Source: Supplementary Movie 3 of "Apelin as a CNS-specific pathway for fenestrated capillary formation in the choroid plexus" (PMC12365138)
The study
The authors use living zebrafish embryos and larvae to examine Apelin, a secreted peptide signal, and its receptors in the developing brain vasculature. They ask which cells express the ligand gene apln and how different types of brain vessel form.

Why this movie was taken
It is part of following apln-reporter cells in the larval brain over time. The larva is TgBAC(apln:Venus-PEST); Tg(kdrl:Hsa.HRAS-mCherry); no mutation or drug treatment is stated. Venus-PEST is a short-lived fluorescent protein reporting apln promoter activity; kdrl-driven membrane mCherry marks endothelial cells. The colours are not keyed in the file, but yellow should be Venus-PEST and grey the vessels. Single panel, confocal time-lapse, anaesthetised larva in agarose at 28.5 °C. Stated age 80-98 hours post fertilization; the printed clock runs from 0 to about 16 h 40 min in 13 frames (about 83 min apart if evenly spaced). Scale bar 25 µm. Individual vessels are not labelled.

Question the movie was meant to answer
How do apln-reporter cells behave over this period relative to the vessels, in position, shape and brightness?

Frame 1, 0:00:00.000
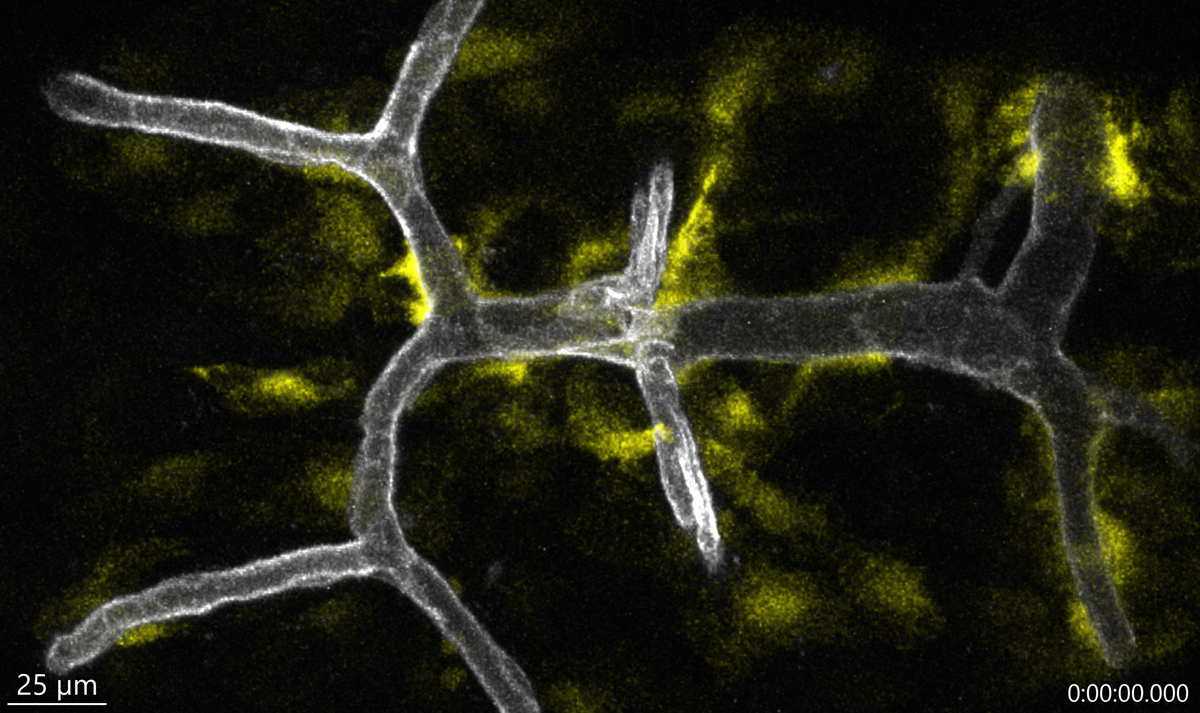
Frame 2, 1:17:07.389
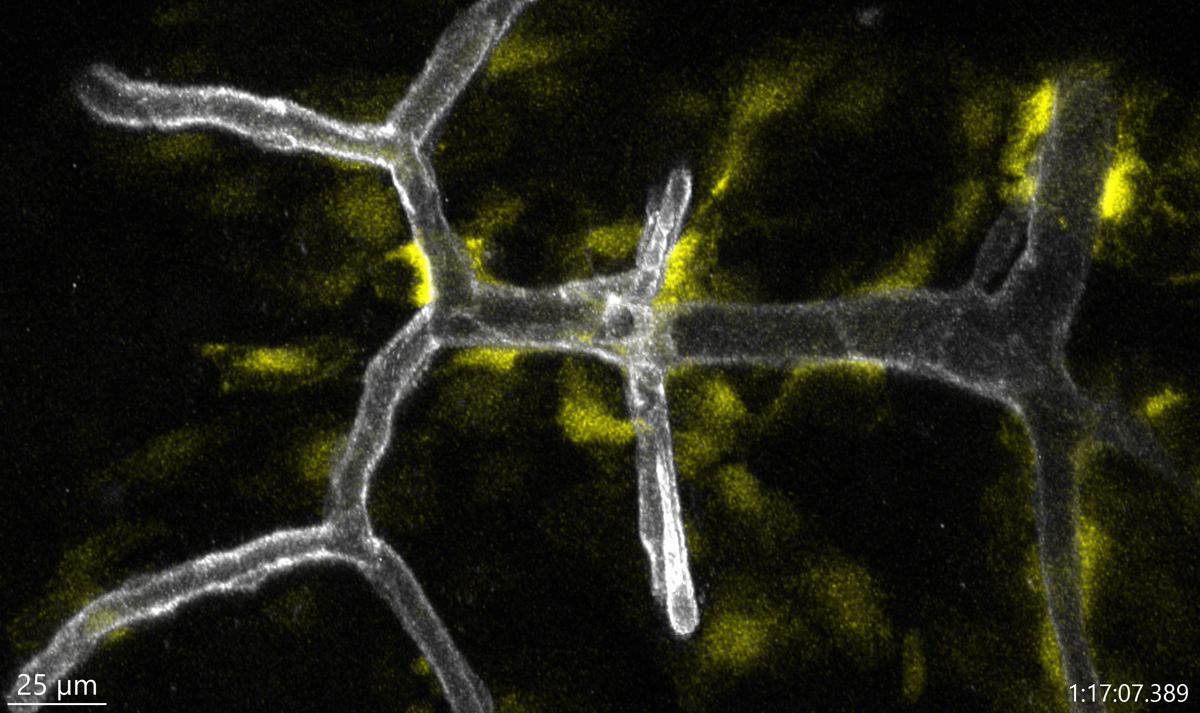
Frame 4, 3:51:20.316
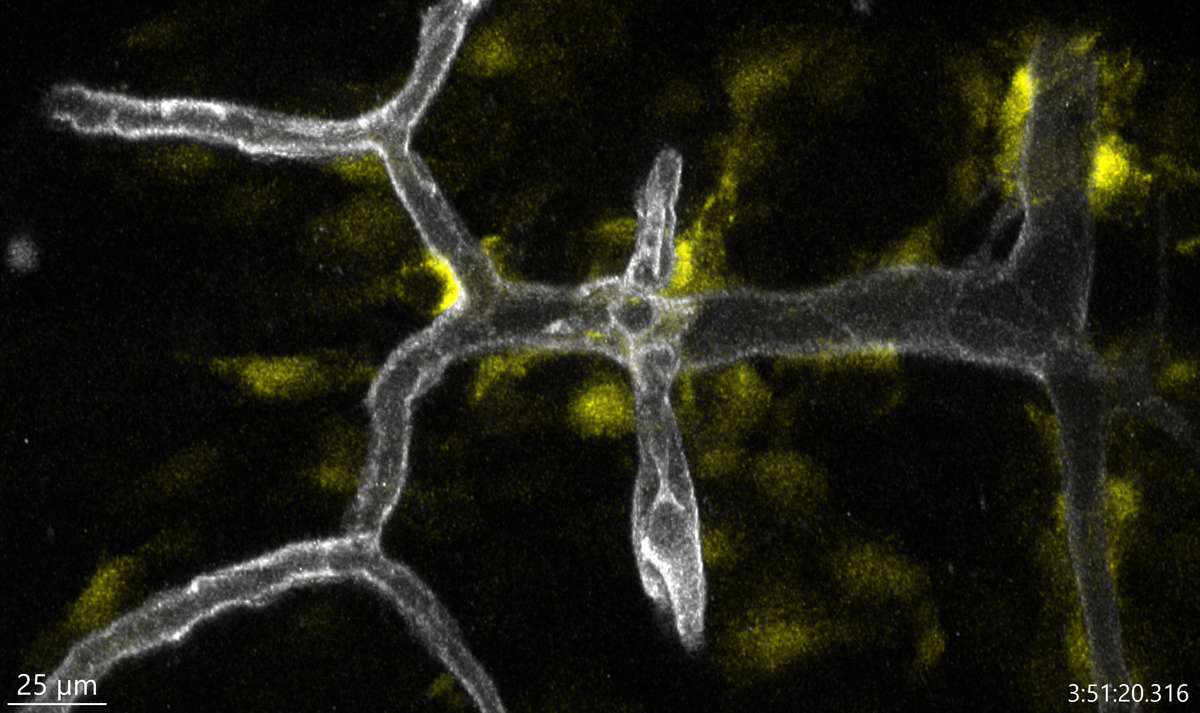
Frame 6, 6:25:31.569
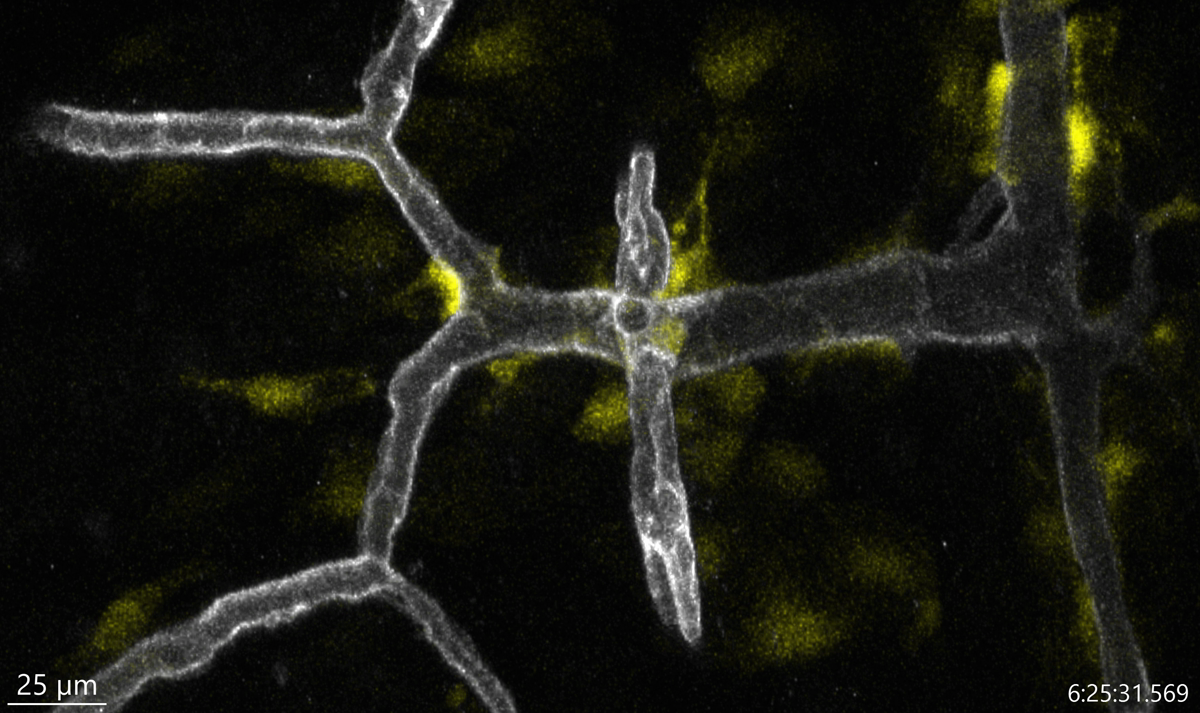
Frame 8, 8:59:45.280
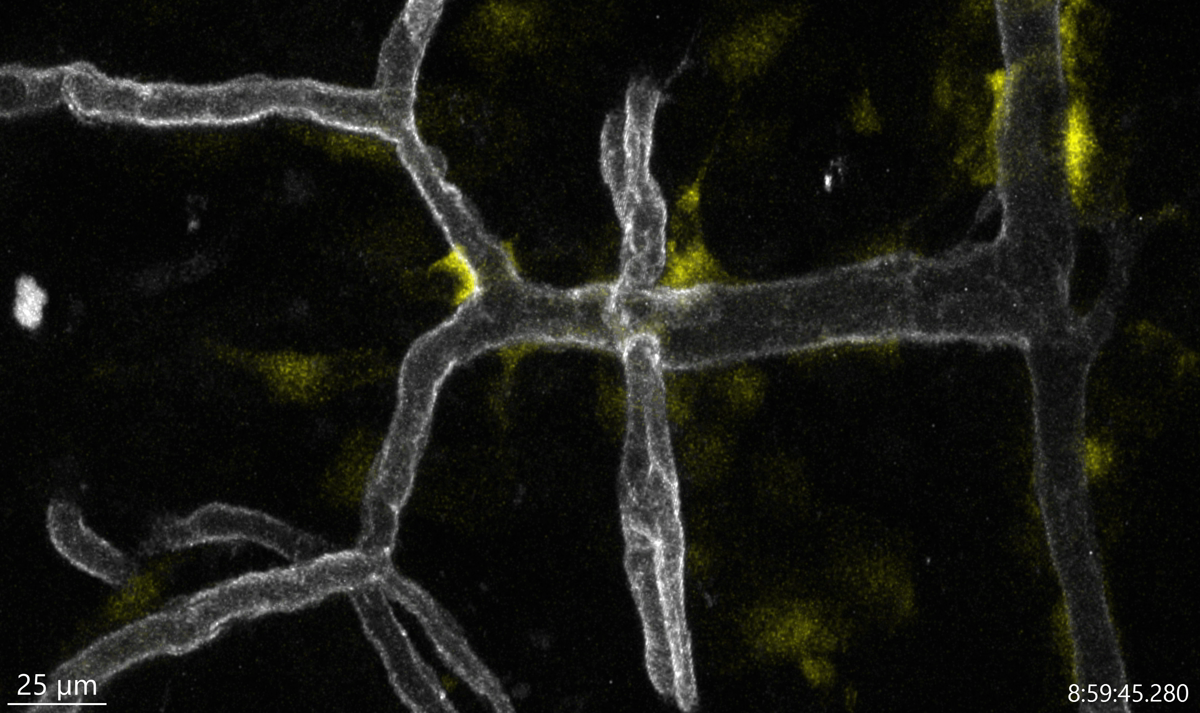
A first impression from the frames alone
The endothelial arm later enters the tissue that an apln-expressing process occupied before it withdrew. In the first frames the apln-expressing cell beside the shorter slender branch reaches away from the trunk in a long fine process that leads toward a dimmer apln-expressing cell beyond the branch tip. The process shortens and the cell gathers into a column over frames 6-8. The first endothelial filopodia-like process appears at the branch tip in frames 7-8. By frames 12-13 the favoured arm curves into about the same area, measured relative to the trunk crossing. The side process that pointed elsewhere is reduced to a stub. In the trunk, sprouting vessels are known to follow apln-expressing cells. Here the order suggests a further possibility: the cell's process, or Apelin or matrix left along it, marks a path that the tip cell later takes. The same order could mean that sprouting starts only once the perivascular cell lets go. Both are inferences from one larva, and projection could bring structures at different depths into apparent line.

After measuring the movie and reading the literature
Vessel sprout does not retrace the signalling cell's process
In one zebrafish larva, a new sprout from a brain vein appears while a neighbouring apln-expressing cell is losing a thin process, but in the aligned flat images the sprout runs beside that process rather than along it, and only its outer part comes near a second, fading apln-expressing cell.

The tests that would settle this claim cannot be run here: depth, more larvae, ablation, and mutants at this age. The test that could be run, projected overlap, came out against it. Everything below concerns one arm beside one cell in one larva.

A transverse vein, probably the midcerebral vein (inference from position), crosses the dorsal trunk vessel. Beside its shorter limb an apln-expressing cell initially sends a thin process toward a second, dimmer apln cell. The first reader proposed that a new endothelial arm later takes the route this process vacated.

The separate events are real. The middle of the process loses about 22-fold of its signal by frame 9, while the cell body and distal cell lose about two-fold. Filaments appear at the vein tip in frames 7-8, an arm by frames 11-13, and a side process shrinks to a stub.

The shared route is not supported. After registration, at most 8% of new endothelial pixels lie within 2.5 µm of the early process axis in 6 of 6 frames (8-13), at a median distance of 9-16 µm. The same test on the residual process gives 93-97%. A turn of 10-40° would have put the arm on more early apln signal in 5 of 5 frames, though in frames 10-12 only slightly more.

Several measurements go the other way. The arm's heading is richer in early apln than most backward directions. Registration jitter raises overlap to 29% in frame 12, and the distal cell itself drifts about 13 µm in the aligned images. New endothelium comes within 2 µm of the distal cell's edge by frames 10-11, while that cell is still visible. The process had begun to dim by frame 4, before the filaments, although 61-78% of its rows remain in frames 7-8. Partial withdrawal therefore precedes sprouting; complete withdrawal does not.

Depth is a serious caution. Both limb ends shift outward between frames 6 and 8 and extra vessels appear in frames 8-9 only, just when the filaments are first seen.

The likeliest account is ordinary lateral sprouting coinciding with reporter shutdown. The paper reports normal midcerebral veins in apln mutants and no detectable receptor reporter in blood-brain-barrier vessels after 54 hpf, though I see faint reporter on lateral branches in Fig. 3d. Supplement Fig. 8a prints this arm without comment. Trunk tip cells are already known to follow apln cells, and hindbrain sprouts to extend and retract protrusions. A response to the distal apln cell is seen once, is untested, and cannot be claimed.

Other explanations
1. The tip responds to the distal apln cell itself, by attraction or contact; about 12%. For: nearest distance falls from 7.0 to 0.4 µm over frames 8-11. Against: a 10-40° turn would be apln-richer in 5 of 5 frames; no depth information; vessel class reported not to need Apelin.

2. Depth artefact: a sprout already present enters the imaged range as the larva tilts; about 10% as the whole explanation, likelier as a contributor. For: limb ends shift together and extra vessels appear in frames 8-9. Against: filaments change shape, thicken and are pruned over frames 9-13.

3. The process, or Apelin or matrix left along it, marks the path (first reader); about 4%. Against: overlap at most 8%. Not fully excluded because registration and depth are limited.

4. Sprouting is released by partial withdrawal of the perivascular cell; about 4%. For: the process dims from frame 4, before the filaments. Against: most process rows are still visible at the first filaments, and there are filopodia on the opposite side without such a cell. One event cannot separate order from cause.

Other causes: about 2%.

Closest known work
Nearest: PMC11225789 (opened by keyword). Trunk tip cells extend toward and migrate along apln-expressing neural progenitors. Same reporter and vessel marker; different tissue and stage, and the cells are present rather than withdrawn. Left as new after this: nothing established; only the untested possibility that a late MCeV sprout approaches a meningeal apln cell.
PMC12365138 (source paper, opened by keyword): meningeal Apelin guides fenestrated sprouts; MCeV formation unaffected in mutants.
PMC12702683 (opened by keyword): hindbrain capillary sprouts at 3-5 dpf extend and retract several protrusions before heading for a target, via Cxcr4a/Cxcl12b. Same kind of behaviour as the arm plus pruned side process; different parent vessel (PHBC).
PMC7644104 (opened by keyword): perivascular fibroblasts associate with nascent trunk vessels and become pericytes; no path marking in the passages read.
PMC8484481 (abstract only): collagen fibres guide regenerating fin capillaries; nearest lead for matrix left as a track.
PMC7840183 and PMC10229134 (abstracts only): Vegf combinations drive fenestrated brain vessels.

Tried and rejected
- Fade alone as the cause of process loss: rejected, since the process falls about 22-fold against about 2-fold for body and distal cell by frame 9.
- First registration attempt returned no output; replaced by template matching with rotation. Frames 12-13 match worst, so jitter was tested.
- Same-frame overlap of arm and distal apln gave 0.00-0.02; set aside because yellow computed under grey vessel pixels may be suppressed by the display blend, and replaced by edge distance.
- Movie 4 as a replicate: no vessel marker.
- Apln mutant Movie 2 as a test of arm direction: ends at 67 hpf.

